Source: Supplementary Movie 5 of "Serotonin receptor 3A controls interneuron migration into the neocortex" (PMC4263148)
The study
The authors ask whether the ionotropic serotonin receptor 5-HT3A plays a part in the migration of cortical interneurons that arise from the caudal ganglionic eminence, using mouse embryos, cultures and brain slices.

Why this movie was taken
It is the control (receptor intact) to be compared with a matching movie of Htr3a-knockout slices. It shows an acute coronal cortical slice from an E17.5 GAD65-GFP mouse embryo. GFP (green) preferentially labels interneurons derived from the caudal ganglionic eminence. Single panel, confocal; stacks 50 µm thick (3 µm steps) were taken every 10 min; the printed clock runs from 0 to 8 h. Red lines and the label CP mark the cortical plate compartment (upper); white lines and the label IZ mark the intermediate zone (lower). Arrowheads were added by the authors to mark followed cells, with colour referring to compartment; the end image carries drawn migratory tracks. Scale bar 50 µm.

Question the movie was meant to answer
How do labelled interneurons that start in the intermediate zone move over 8 h, and where are they at the end?

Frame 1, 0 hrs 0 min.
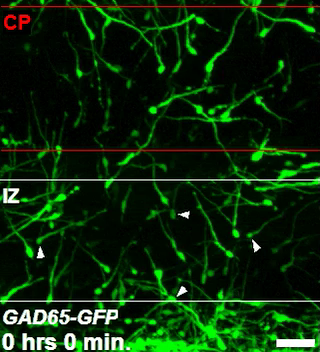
These are cortical interneurons caught partway between their deep migratory stream and the cortical plate. GAD65-GFP preferentially labels cells born in the caudal ganglionic eminence. In other work, such cells enter the cortex tangentially, along deep and marginal streams, then turn radially to invade the plate. Each extends a leading process that samples cues and often branches, and the nucleus then follows in jumps (nucleokinesis), pulled by microtubules and pushed by actomyosin contraction at the rear. 5-HT3A is a serotonin-gated cation channel, so serotonin could depolarise these neurons and raise their calcium, which probably feeds into that motor cycle. Here the receptor is intact, giving the baseline for the knockout.

At time zero the deepest tissue, below the intermediate zone, is crowded with labelled cells and fibres, probably the deep tangential stream. Within the intermediate zone, many interneurons are already polarised radially, with a compact soma on the deep side and one long process reaching toward the plate. Others lie obliquely or nearly horizontally, so both orientations coexist. Interneurons already populate the plate too, many with processes pointing toward the pia. The four marked cells all start in the intermediate zone, one at its deep border. Shape suggests a heading, but only later frames can show whether the somata follow these processes.

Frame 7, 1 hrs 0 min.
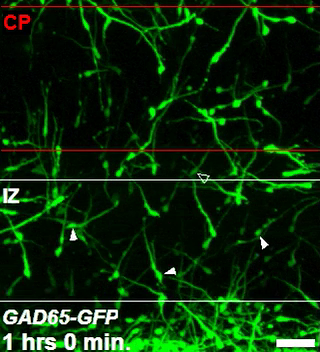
The interneurons are advancing by nucleokinesis in separate jumps, and most of those already polarised toward the plate follow their leading processes, so early shape was a fair guide to heading. The uppermost marked cell travels about 60 µm and leaves the intermediate zone between 40 and 50 min; its open arrowhead marks that exit, but it has not yet entered the plate. The left marked cell waits about 20 min, leaps obliquely along its process, then pauses again. The right one gains only about 10 µm. An unmarked neighbour holds still for 40 min, then climbs some 45 µm. Staggered pauses suggest each cell runs its own motor cycle, probably bursts of rear actomyosin contraction following process extension.

The deepest marked cell rises about 30 µm while an unmarked one seems to descend past it; their somata overlap near 40 min, so this crossing relies on the authors' tracking. Several plate cells barely move.

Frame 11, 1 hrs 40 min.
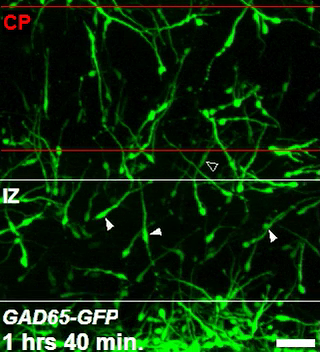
Leading-process growth and nucleokinesis now visibly alternate, so the interneurons look self-propelled along processes that have already chosen a path. The deepest marked cell holds still for about 20 min, then its soma surges some 50 µm up its leading process in the next 20, leaving a thin trailing process behind. That burst fits rear actomyosin contraction plus microtubule traction, though neither is labelled. The left marked cell differs: its swollen process tip, probably a growth cone, advances toward the plate while the soma follows in steps, about 40 µm in all. The right marked cell creeps about 15 µm, and the one already out of the intermediate zone is still below the plate.

Not every cell climbs. One deep intermediate-zone cell travels mostly sideways behind a near-horizontal process, so tangential migration continues beside radial invasion. In the plate, one interneuron moves about 30 µm toward the pia, trailing a beaded process, while a neighbour stays put.

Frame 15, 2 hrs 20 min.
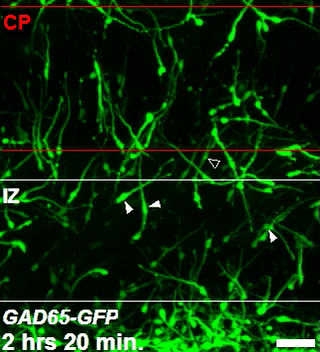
The interneurons keep repeating the same cycle, and the deepest-starting marked cell now shows its order clearly. While its soma pauses for 20 min, its trailing process withdraws; the soma then climbs about 35 µm in the next 20. Rear retraction before translocation fits actomyosin contraction behind the nucleus, though that remains inferred. An unmarked cell follows just behind, perhaps using the same substrate, but overlap in depth could mimic contact. The left marked cell advances about 35 µm in two main steps. The right marked cell and the one outside the intermediate zone stay almost in place.

Heading varies among neighbours. On the left, interneurons send long processes into the lower plate, and one plate cell rises about 40 µm toward the pia. Another plate cell descends by a similar distance along its deep-pointing process, so plate entry does not commit every cell to outward movement. The sideways-moving intermediate-zone cell continues, its leading process now curving deeper, probably steering it away from the plate.

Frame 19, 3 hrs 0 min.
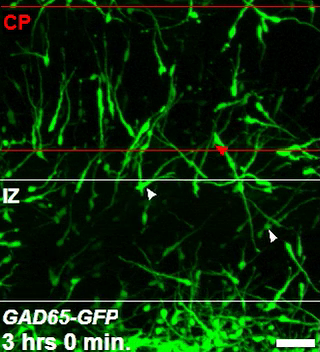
Plate entry is now visible as radial nucleokinesis carries several interneurons across the border, each on its own timing. On the left, one unmarked soma climbs about 30 µm into the plate fairly steadily, while its neighbour waits at the border until 2 h 40 min and then follows; a third plate cell rises about 45 µm. The first marked cell is now scored as having entered the plate, although overlap with a brighter plate cell hides its crossing.

The left marked soma rounds up and pauses, then advances after 2 h 40 min behind its oblique process. The deepest-starting one also climbs, along its radial process, and the two overlap just inside the intermediate zone. The follower leaps about 20 µm only in the last 10 min, which supports a shared route but not a synchronised motor.

Inward movement persists. The sideways-moving cell follows its deeper-curving process, as suspected, and the plate cell that was already descending sinks about 35 µm more. Another soma slides deeper from beside the stalled right marked cell, probably a neighbour, though overlap makes identity uncertain.

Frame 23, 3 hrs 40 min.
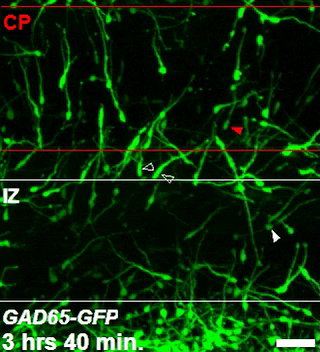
The two marked interneurons that met at the upper edge of the intermediate zone now leave it separately, each pulling its soma along its own leading process. One follows a radial process and is out by 3 h 10 min; the other stays inside for 20 min longer, then exits along an oblique process. The deepest-starting cell arrived with the radial process and the left-starting cell with the oblique one, so each most simply kept its heading: their meeting looks like a brief crossing, not a committed shared path, although the somata themselves overlapped. The follower rises about 20 µm behind the oblique one.

The first marked soma now separates from the brighter plate cell and lies clearly inside the plate, confirming its entry. The right marked cell stays stalled with its processes extended, so having a process is not enough to trigger nucleokinesis.

In the plate, several interneurons climb 30–55 µm, while the one already descending sinks another 20 µm or so toward the border along its deep process. Below, the sideways-moving cell completes its turn and slides out of the intermediate zone into the deep stream. The soma that slid from beside the right marked cell also continues deeper. Polarity thus still predicts direction both ways.

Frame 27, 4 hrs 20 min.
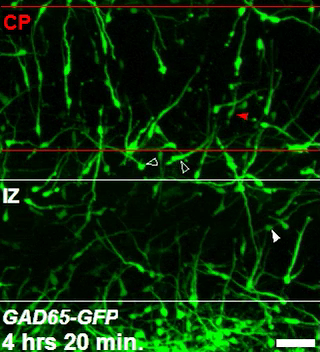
Interneurons are steering by choosing between branches of the leading process. Near the right edge, a deep intermediate-zone cell starts with two similar branches. From about 3 h 50 min one lengthens by about 35 µm and thickens toward the plate, while the other shrinks to a stub, mostly after 4 h. The soma rises about 15 µm toward the surviving branch as this happens. Probably microtubules and membrane supply stabilise the winner while actomyosin withdraws the loser, though neither is labelled. The bright cell beside it slides deeper and leaves the field, so guidance differs between close neighbours.

New cells are also joining from the deep stream: one soma pauses just below the intermediate zone until 4 h, then leaps about 20 µm into it.

The oblique marked cell advances about 30 µm toward the plate, and the one inside climbs about 15 µm. The radial marked cell nearly stalls and the right one stays put. Several plate cells keep climbing. The descending plate cell draws in its rear by 3 h 50 min, leaving a bead behind, then halts about 25 µm above the border, so inward migration is saltatory too.

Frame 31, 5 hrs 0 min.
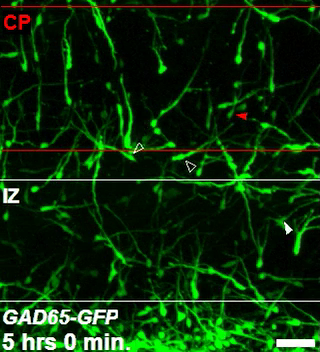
Branch choice now becomes movement. The interneuron near the right edge waits until 4 h 30 min, then pulls its soma about 30 µm up the surviving branch in 10 min. Its trailing process withdraws as the soma edges on, and by 5 h the leading process has forked again. Steering therefore looks iterative: branch, select, translocate, branch again, probably through local cytoskeletal stabilisation.

The right marked cell ends its long stall with a jump of about 20 µm after 4 h 50 min, so its motor was paused, not lost; it lands where a neighbour lay, so identity rests on the authors' tracking.

From the deep border, an elongated soma travels about 50 µm along a strongly oblique process. Nearby, two overlapping cells separate: one climbs about 30 µm radially, while the other holds a horizontal process. Farther left, an interneuron slides sideways about 20 µm.

Of the two marked cells between the zones, the radial one nears the plate border early, then pauses; the oblique one barely moves. The descending plate cell resumes after 4 h 40 min and reaches the same border from above.

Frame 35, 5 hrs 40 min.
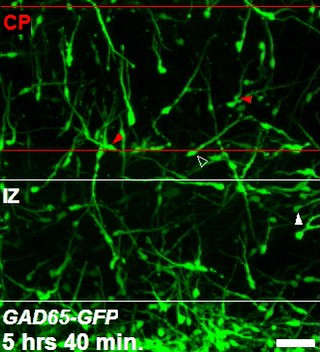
The radial marked interneuron enters the plate almost sideways: between 5 h 10 and 5 h 20 min its soma shifts along the border and ends just above it, about 25 µm from where it paused by the end of the interval, so entry need not follow a radial path. The oblique marked cell creeps about 15 µm to the border behind a long slanted process. The right marked cell moves on about 25 µm in several short steps and separates from an overlapping neighbour. The first marked cell climbs about 20 µm.

Traffic crosses that border both ways. As several plate cells climb 25–35 µm, the descending plate cell probably leaves the plate: by 5 h 40 min a soma lies just below the border on a deep-pointing process, although overlap with the radial marked cell and climbing neighbours hides the crossing.

Deep in the intermediate zone, the elongated sideways cell travels about 50 µm, nearly tangentially, and catches up with a second soma ahead on the same line. Its rear leaves beaded remnants. Another soma slides sideways out of a cluster at the zone's upper edge.

Near the right edge, the reforked cell draws in its rear until the soma is compact beside the fork, probably by rear actomyosin contraction.

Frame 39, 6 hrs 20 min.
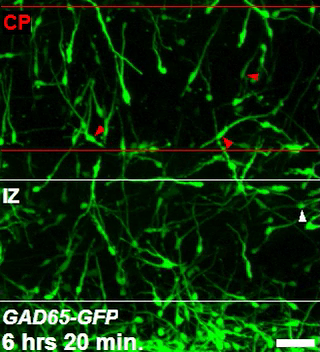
The interneurons that reached the plate now advance in it, each by a pause and then a jump. The oblique marked cell enters by 5 h 50 min, pauses about 20 min, then pulls its soma some 20 µm along its slanted leading process. The radial marked cell waits about 30 min before a similar jump, away from the border, leaving a trailing process. The first marked cell climbs about 30 µm, mostly after 6 h. Only the right marked cell remains in the intermediate zone, nearly still.

An unmarked plate cell loses most of its long beaded trailing process by 6 h, then surges about 30 µm toward the pia in 10 min. This again fits rear contraction driving nucleokinesis.

The deep sideways pair has not turned radially: the two somata keep moving tangentially in tandem, separating and then overlapping again, while a radial cell that had overlapped them climbs away. At the upper edge of the intermediate zone, another interneuron glides sideways about 25 µm. The soma that appeared below the plate, probably the descending plate cell, slides about 15 µm deeper along its process. The reforked cell resumes, moving into its fork.

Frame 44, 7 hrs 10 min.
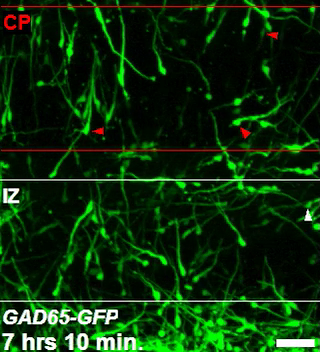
Plate interneurons keep moving by nucleokinesis, but neighbours sharing the same tissue head in opposite directions, so heading seems set cell by cell. The first marked cell pauses about 20 min, then climbs some 45 µm by 7 h, while a plate neighbour slides about 25 µm deeper. At the left, a lower-lying cell leaves the intermediate zone behind an oblique process entering the plate. Its neighbour drops about 50 µm into that zone along one deep-pointing process. It is probably the cell that has been descending through the plate since the second hour, so this is sustained inward migration, not a brief retreat. In mouse slices from other work, about 14% of interneurons in the plate moved toward the ventricle [PMC1950908].

The oblique marked cell withdraws its trailing process while advancing about 25 µm, then stalls after 6 h 50 min. The radial one also loses its rear process and becomes compact below a radial process, barely moving: retraction need not bring an immediate jump. The right one creeps about 10 µm.

The deep sideways pair now separates into two somata, each with its own leading process. Nearby, radial cells continue climbing.

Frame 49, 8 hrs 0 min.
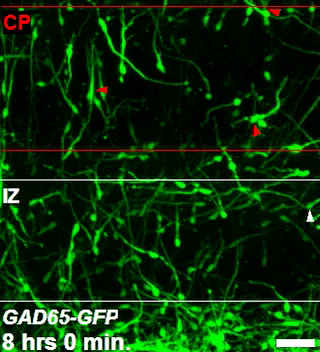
By the end, three of the four marked interneurons have invaded the plate, while the right one stays nearly still in the intermediate zone. The radial marked cell ends its pause: its soma climbs about 50 µm along its radial process, slowly at first and faster after 7 h 30 min, so withdrawing its rear process had not ended migration. The first marked cell reaches the top of the plate, mostly between 7 h 30 and 7 h 50 min. The oblique one advances about 25 µm by 7 h 40 min, then stops as its leading process bends toward the pia, probably steering.

Inward movement also persists. A plate cell's deep-pointing process turns sideways and grows about 45 µm while its soma follows only about 15 µm, and the cell that sank into the intermediate zone slides another 30 µm deeper. Two unmarked intermediate-zone cells climb about 40 µm.

So with the receptor intact, migration remains active but intermittent, and it runs inward as well as outward; the receptor's contribution needs the knockout comparison.

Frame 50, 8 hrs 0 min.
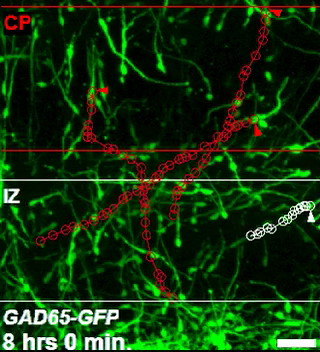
No time has passed and the cells have not moved; the authors' tracks now summarise the 8 h. Each interneuron travelled saltatorily: clustered positions mark pauses and wider gaps mark jumps, as expected of nucleokinesis. Three cells migrated about 290–320 µm net (roughly 36–40 µm/h) from the intermediate zone into the plate. The fourth gained only about 85 µm and remained in the zone, its last positions crowding together as it slowed.

Routes differ: the first cell climbs mostly radially; the left-starting one shifts sideways more than it rises; the deepest-starting one climbs, sidesteps leftward across the border, then turns radial. So a radial start is not required for plate invasion, nor does it fix the later route. Two tracks overlap in the lower plate at different times, perhaps sharing a substrate.

Where the left- and deepest-starting cells meet, the tracks run straight through each other, which agrees with each cell keeping the process it arrived with: the left-starting cell became the oblique one. Four chosen cells cannot establish a population rate.

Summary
Interneurons migrate by extending a leading process, choosing among its branches, then pulling the soma forward in jumps separated by pauses. The motor is probably microtubule traction plus rear actomyosin contraction, though neither was labelled. At 0 h, labelled cells already occupied both compartments, many polarised toward the plate. Somata then jumped, often 20–50 µm in 10–20 min, after pauses from about 20 min to over three hours. The first marked cell left the intermediate zone by 50 min, was scored in the plate by 3 h and reached its top by 7 h 50 min. Two others met near the zone's upper edge around 3 h, left by about 3 h 10 and 3 h 30 min, and entered the plate by about 5 h 20 and 5 h 50 min. The fourth stalled from about 1 h 30 to 4 h 50 min, crept obliquely and stayed behind. Meanwhile, unmarked neighbours moved sideways or inward; one probably travelled from the upper plate down into the intermediate zone. Tangential, outward and inward migration thus coexisted in the same tissue.

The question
Labelled interneurons starting in the intermediate zone moved in saltatory steps, mostly along their leading processes. Of four followed cells, three finished in the cortical plate, about 290–320 µm from their starting points (36–40 µm/h); one had reached the plate's top. The fourth moved about 85 µm and remained in the zone. The movie answers this clearly for these cells: 0 h shows the starts, 3 h, 5 h 20 and 5 h 50 min the staggered entry, and the 8 h track image the outcome. Overlap near 3 h briefly hides two somata, but each leaves on the process it arrived with. It answers only partly for the population, because the authors chose the cells. It cannot show what 5-HT3A contributes without the knockout movie.

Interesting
First, all three successful cells spent roughly 2 h in the roughly 40 µm band between the marked zones, often moving obliquely. This band, perhaps subplate, could slow cells or supply an entry cue. Confidence is low to moderate (three cells, coarse borders). Test: measure dwell and turning across many cells with a subplate marker, then ablate subplate neurons.

Second, some cells migrate inward for hours. One bright plate cell descends along a deep-pointing process from about 1 h 40 min, pauses above the border near 4 h, and probably is the cell that crosses it by about 5 h 40 min, falls about 50 µm into the intermediate zone by 7 h 10 min and keeps sinking: over 200 µm in about 6 h, as fast as the outward cells. Inward movement of a minority of plate interneurons is known from other slices (about 14%, PMC1950908). Confidence is high for inward movement, moderate for a single identity (cells overlap at the border), low for its purpose; slicing could disturb cues. Test: sparse labelling with longer in vivo imaging, or altered chemokine signalling.

Third, one cell near the right edge kept one of two branches (3 h 50 to 4 h 20 min), and its soma then followed. Branch selection may set heading before nucleokinesis. Confidence is moderate, for one cell. Test: image microtubules and myosin, or laser-ablate one branch.

